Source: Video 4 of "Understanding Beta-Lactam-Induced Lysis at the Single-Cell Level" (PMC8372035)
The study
The authors film single Escherichia coli cells exposed to β-lactam antibiotics, which inhibit the penicillin-binding proteins that build the peptidoglycan cell wall. They test whether turgor pressure, membrane channels and cell shape affect how individual cells respond.

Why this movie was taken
It shows a population of a deletion mutant lacking the aquaporin AqpZ (ΔaqpZ, Keio collection strain JW0859-5), one of several channel mutants compared with wild type. Cells were treated with cephalexin; the study used 50 µg/mL, and its agarose-pad experiments placed log-phase cells under LB agarose containing the drug at 37°C. The image is greyscale and appears to be phase contrast, with no fluorescent marker; intact cells look dark on a grey background. Single panel, 1 min between frames, 90 frames; the printed clock (hours:minutes:seconds) runs from 00:00:00 to 01:29:00. Field of view about 121 × 129 µm; scale bar 20 µm.

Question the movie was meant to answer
How do the shape and integrity of cells without AqpZ change over time in cephalexin, and how much do cells differ from one another?

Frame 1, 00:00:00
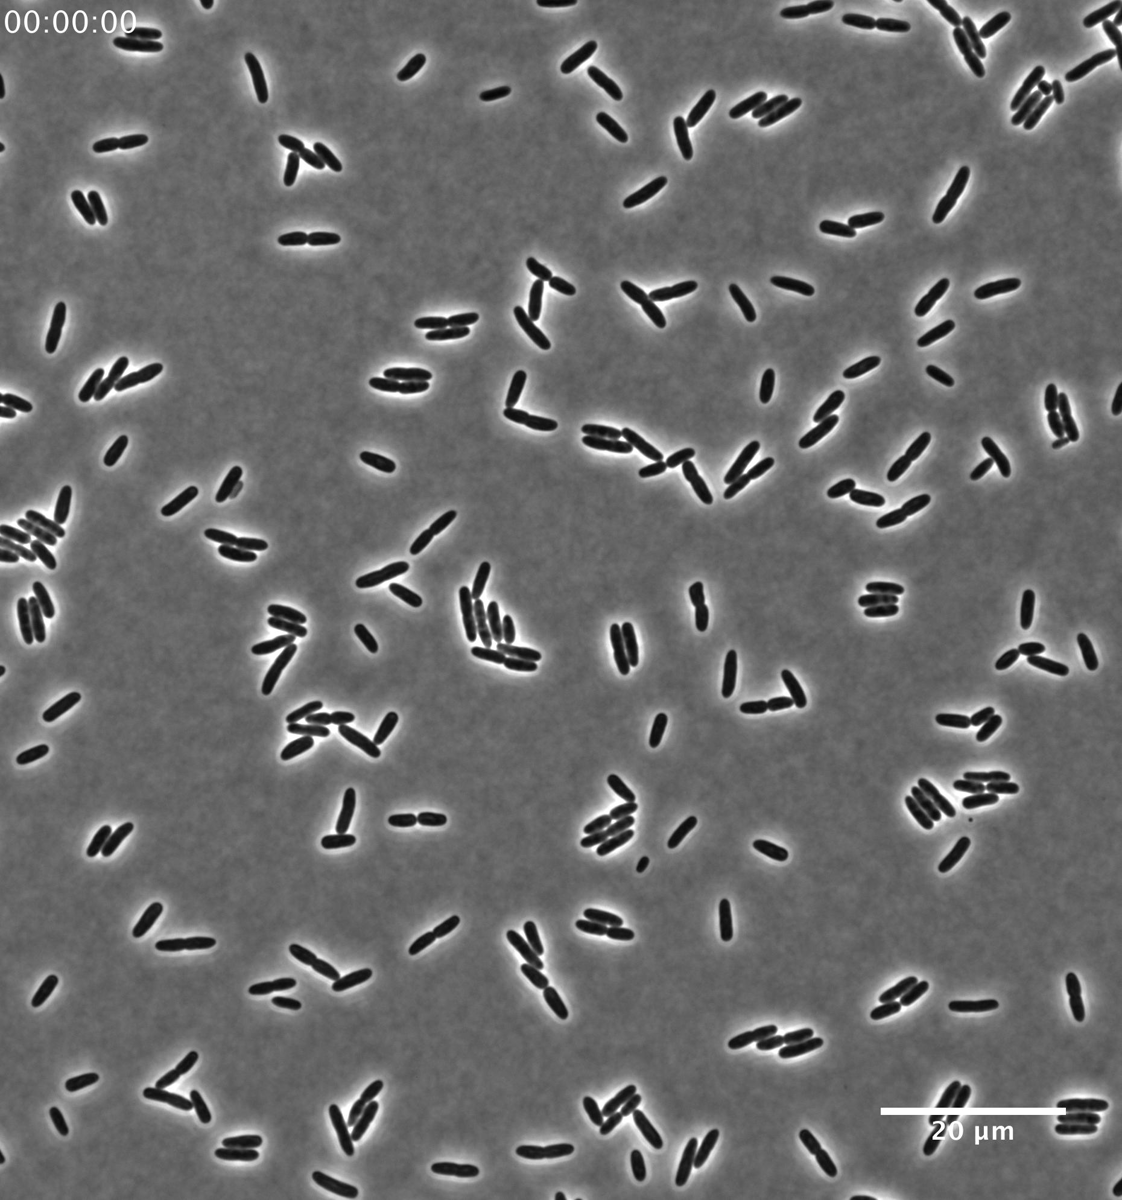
These E. coli cells are rods held in shape by a peptidoglycan wall that bears turgor pressure. During growth, wall synthesis inserts new material along the sidewall, while the division machinery, with its septum-building transpeptidase PBP3 (FtsI), makes the new poles at midcell. Cephalexin is known to inhibit mainly PBP3, so cells typically keep elongating but cannot finish dividing; wall failure at blocked septa can follow, because hydrolases keep cutting there without balanced repair. These mutants also lack AqpZ, the inner-membrane water channel. Water can still cross the lipid bilayer, so the deletion probably slows fast water flux more than it changes resting turgor. The movie tests whether that alters how cells deform, bulge or lyse.

At clock zero the population looks like healthy log-phase cells. Nearly all are uniformly dense, phase-dark rods, roughly 3 to 6 µm long, so their envelopes are holding the cytoplasm in. Many have a midcell constriction or sit end to end or side by side as recent sisters, which shows that division was active until now. Cells therefore meet the drug at different cycle stages, from short newborns to deeply constricted pairs, a likely source of later variation. I see no filaments or clear bulges, although a pale remnant beside one rod may be an earlier casualty.

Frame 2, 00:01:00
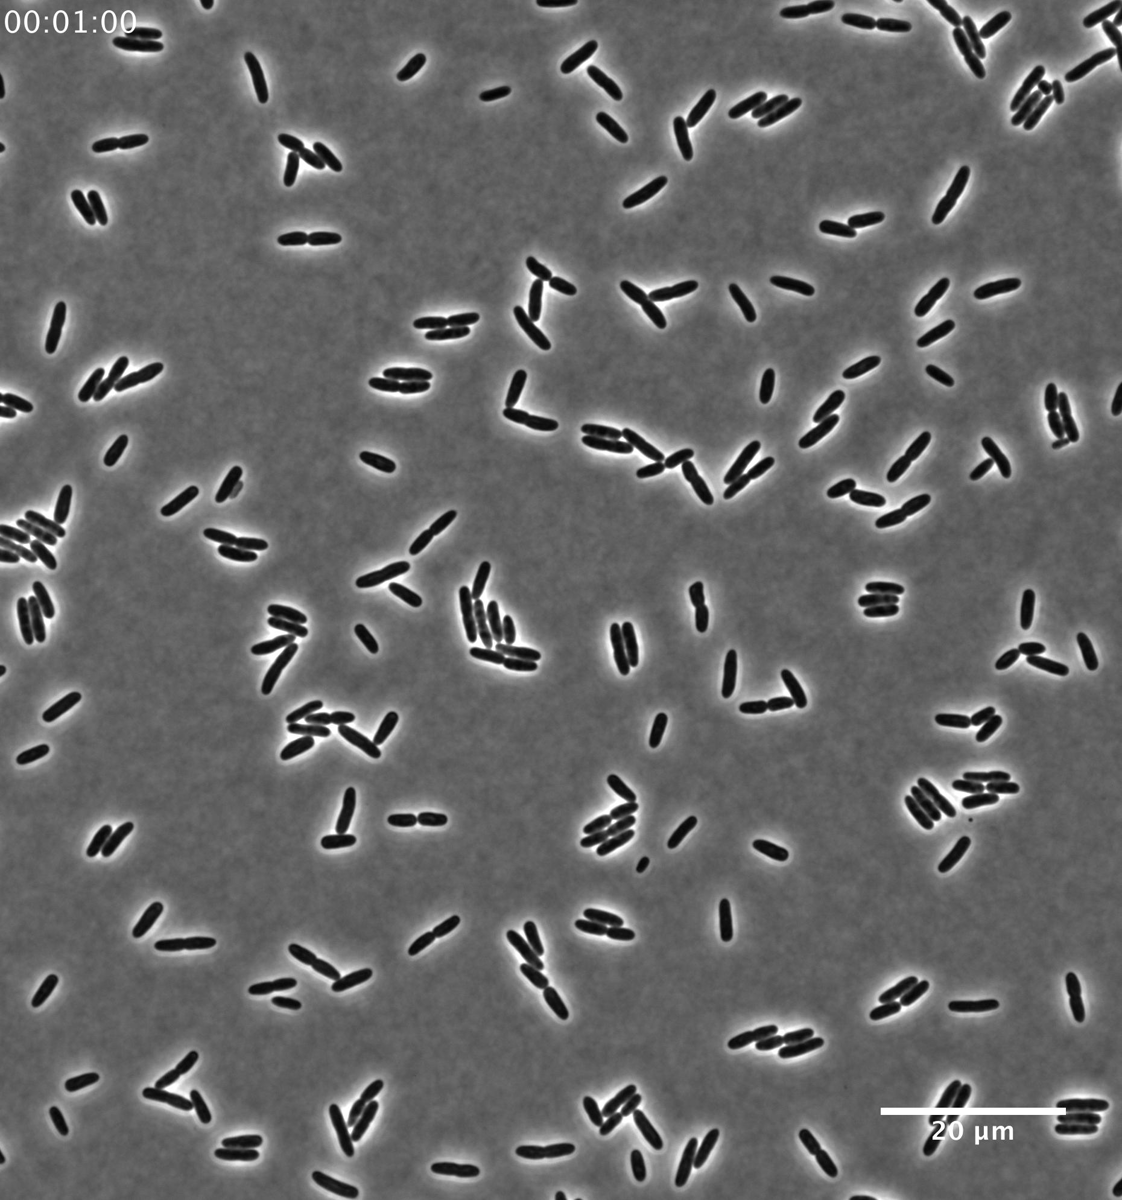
The population did not visibly change in this minute: the same cells remain dense and phase-dark, constricted pairs stay joined at midcell, and no cell bulges or lyses. Cells doubling every 20 to 25 minutes, as is typical in LB at 37°C, would lengthen only about 0.1 µm in a minute, too little to judge here, so the stillness does not mean growth has stopped.

The lack of immediate damage fits how β-lactams work. Blocking PBP3 does not itself break existing peptidoglycan; a weak spot needs further growth and hydrolase cutting without proper septal repair. Even deeply constricted cells, probably the most dependent on PBP3 now, still hold their contents. Losing AqpZ has therefore not made the cells burst at once on the pad, though one minute cannot show whether it changes later failure. The pale remnant beside one rod is also unchanged, consistent with material that predates the movie.

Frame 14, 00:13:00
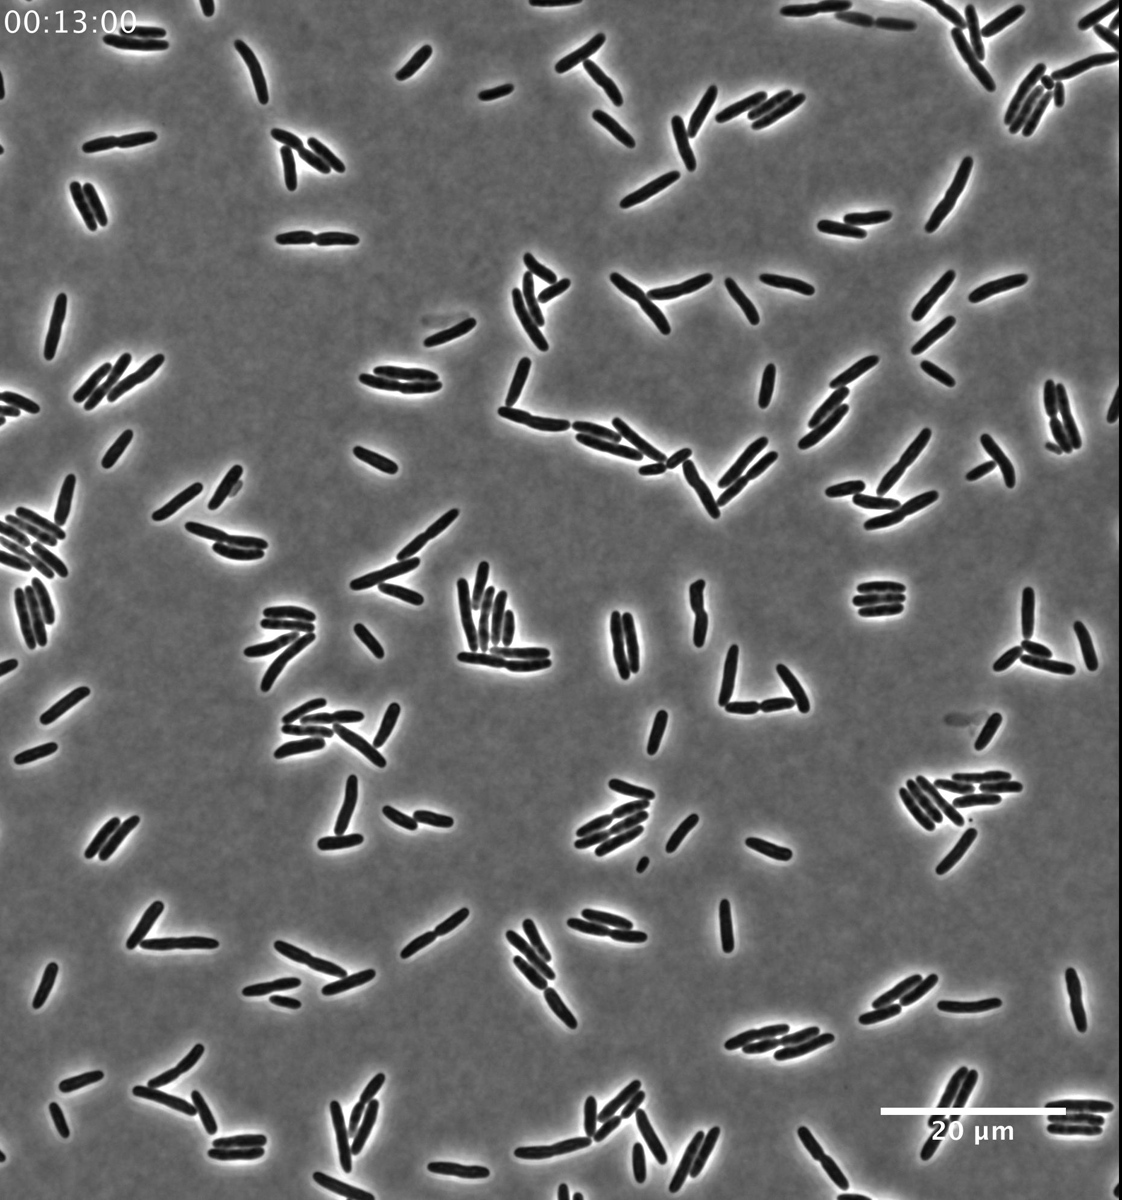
The population now splits: most cells keep elongating, while a few already constricted cells lose envelope integrity. Many survivors have lengthened by roughly a quarter to a third in 12 minutes while staying narrow and phase-dark, so sidewall synthesis continues; a few short cells barely grow. Some joined pairs have kinked or slid past each other, suggesting that divisions already near completion could still finish.

Three constricted pairs empty at different speeds. One is dense at 5 min and a ghost at 6. Another fades from 5 to 9 min, and from 7 min a small pale blob appears beside its waist. A third, near the top edge, dims abruptly at 13 min. Both halves pale in step while touching neighbours stay dense, so cytoplasm is probably escaping through a breach in each pair's own envelope. The blob points to the septum in one pair, where hydrolase cutting without PBP3-dependent repair probably opened the wall; breach size may set the leak rate. I see no turgid round bulge first. Cell-cycle stage therefore looks important for early death, though three cases, without wild type here, cannot reveal AqpZ's role.

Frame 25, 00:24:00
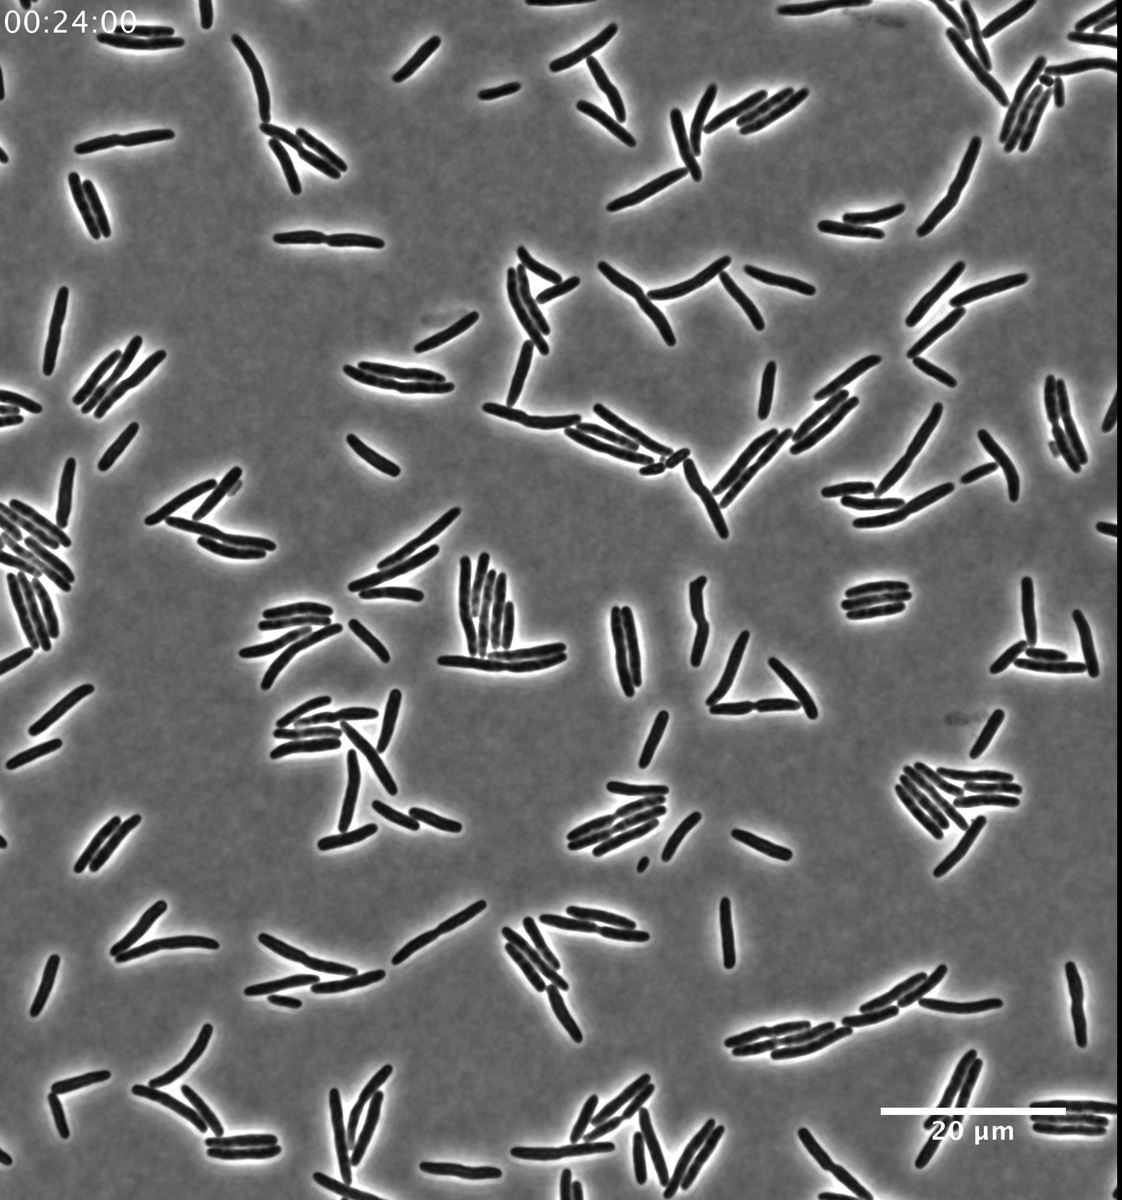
The survivors are now filamenting: sidewall synthesis goes on while division stays blocked. Many cells have lengthened by about another third in 11 minutes, equivalent to doubling in roughly 26 minutes, so the drug and the loss of AqpZ leave bulk growth fairly fast. Short and long cells often gain a similar fraction, as expected if wall is inserted along much of the sidewall, probably by PBP2 and the Rod complex, while PBP3 is inhibited. Isolated constricted pairs, now up to about 12 µm long, keep their waists and do not visibly separate, suggesting stalled septa. A few very short cells barely grow, so physiological state also varies.

The fading pair near the top edge finished emptying within several minutes. One half stays cell-shaped, which suggests that its wall opened locally, whereas the other half becomes patchy by 24 min, so its envelope probably broke up more widely. I see no new lysis or clear bulge. Early death may therefore have removed a vulnerable subset, leaving cells whose weak sites still hold turgor.

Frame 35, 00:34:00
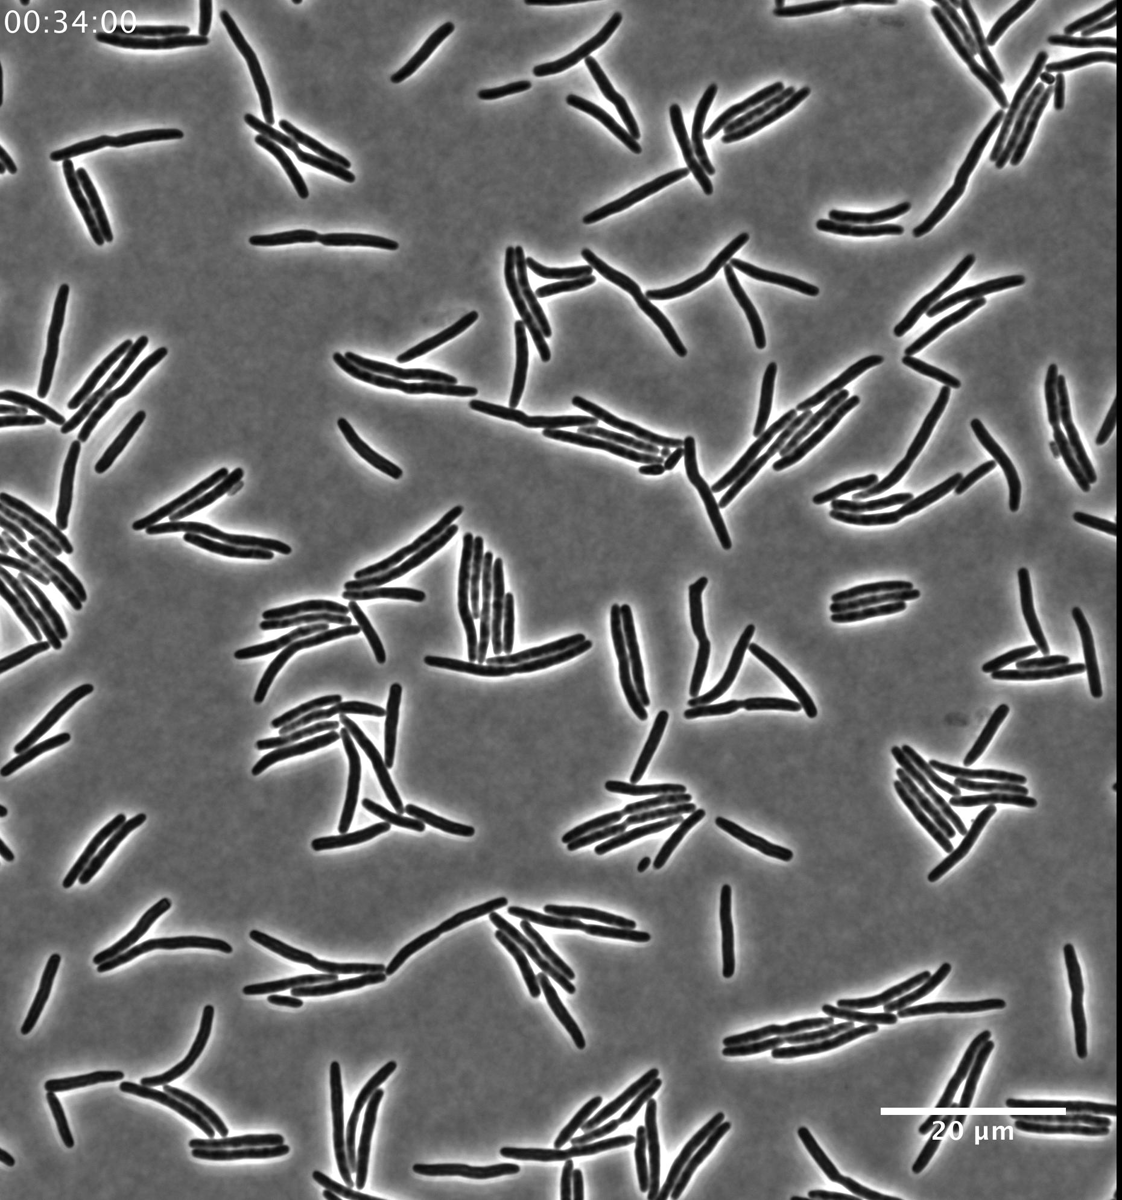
The survivors keep filamenting at nearly the same pace, so sidewall growth has not yet slowed under the division block. Isolated cells typically lengthened by about 30% in 10 minutes, again equivalent to doubling in roughly 26 minutes, without obvious widening. One isolated constricted pair grew from about 12 to 16 µm with its waist intact, so growth on either side has neither resolved nor torn the probable stalled septum. At least two very short cells stayed the same length, so they are probably dormant or damaged rather than merely slow.

Longer cells now push on one another: gaps between groups close, and a pair pressed by the ends of a stack bows into an arc. That bend is probably mechanical, from growth against neighbours and the pad.

I see no new lysis, and earlier ghosts persist. One kinked cell keeps an irregular pole yet still elongates, so its envelope remains functional. Without AqpZ, these cells can still sustain volume growth.

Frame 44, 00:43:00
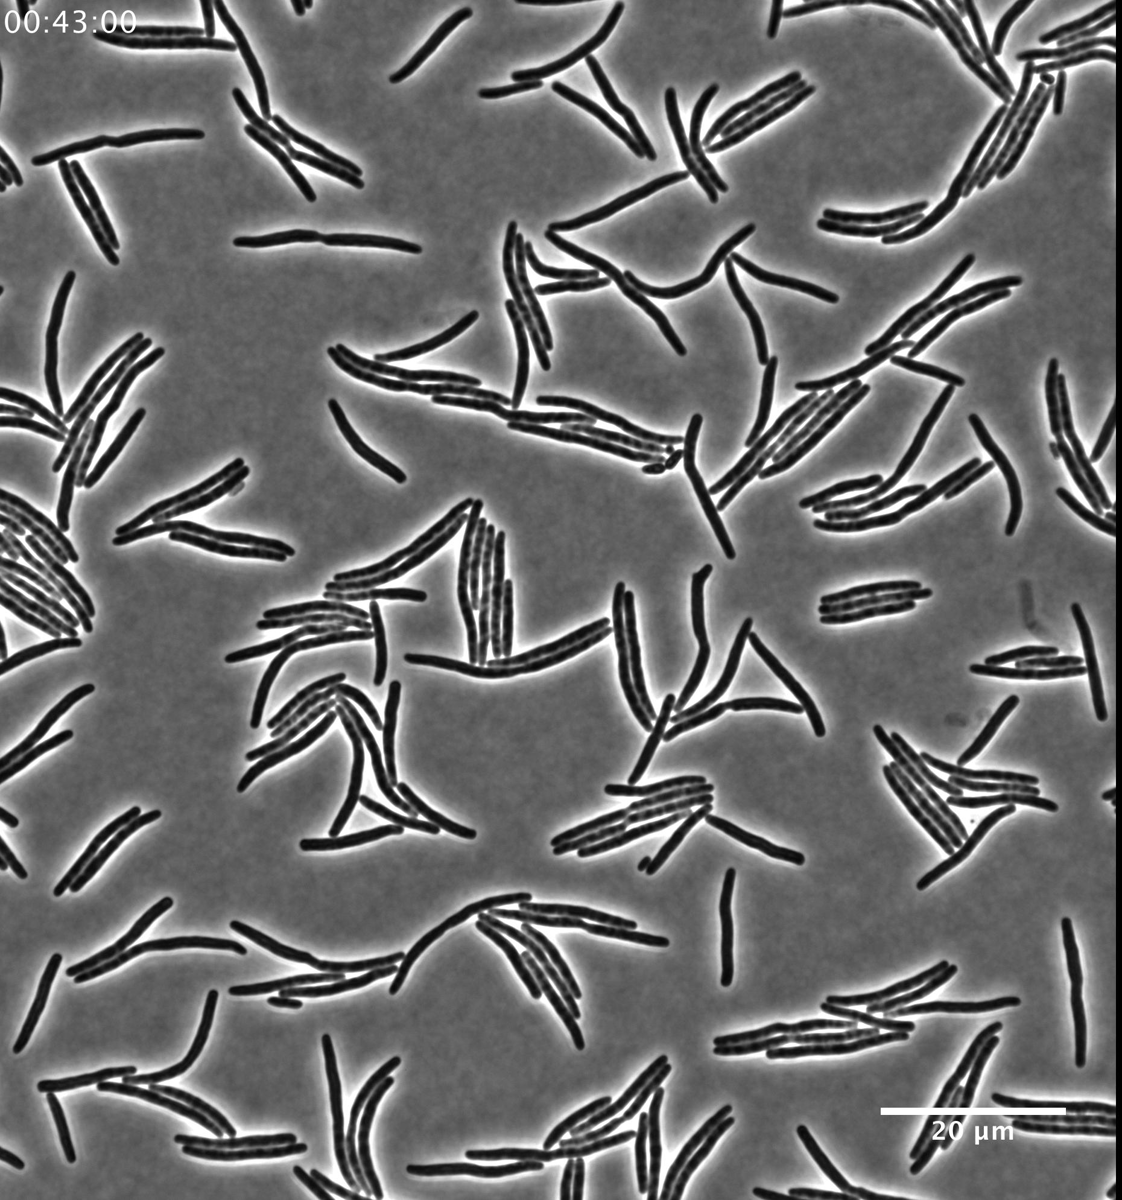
The population is still filamenting, but one elongated cell has now lost its envelope, so the quiet spell after the early deaths is over. A filament about 9 µm long at 34 min, standing on a small group near the right edge, is dense until about 42 min and then becomes a pale ghost within about a minute. Its touching neighbours stay dark, so the failure was its own. Cephalexin probably let hydrolase damage build up at a blocked division site until turgor tore it open. No bulge shows beforehand, but one-minute sampling could miss it. The early deaths therefore did not remove every vulnerable cell.

Isolated survivors mostly lengthen another 25 to 30% in 9 minutes, so they still double in about 24 to 28 minutes, without clear widening. The isolated constricted pair reaches about 20 µm with its waist intact. Crowded filaments slide alongside neighbours or bow further, probably under growth forces, while the dormant-looking short cells stay short.

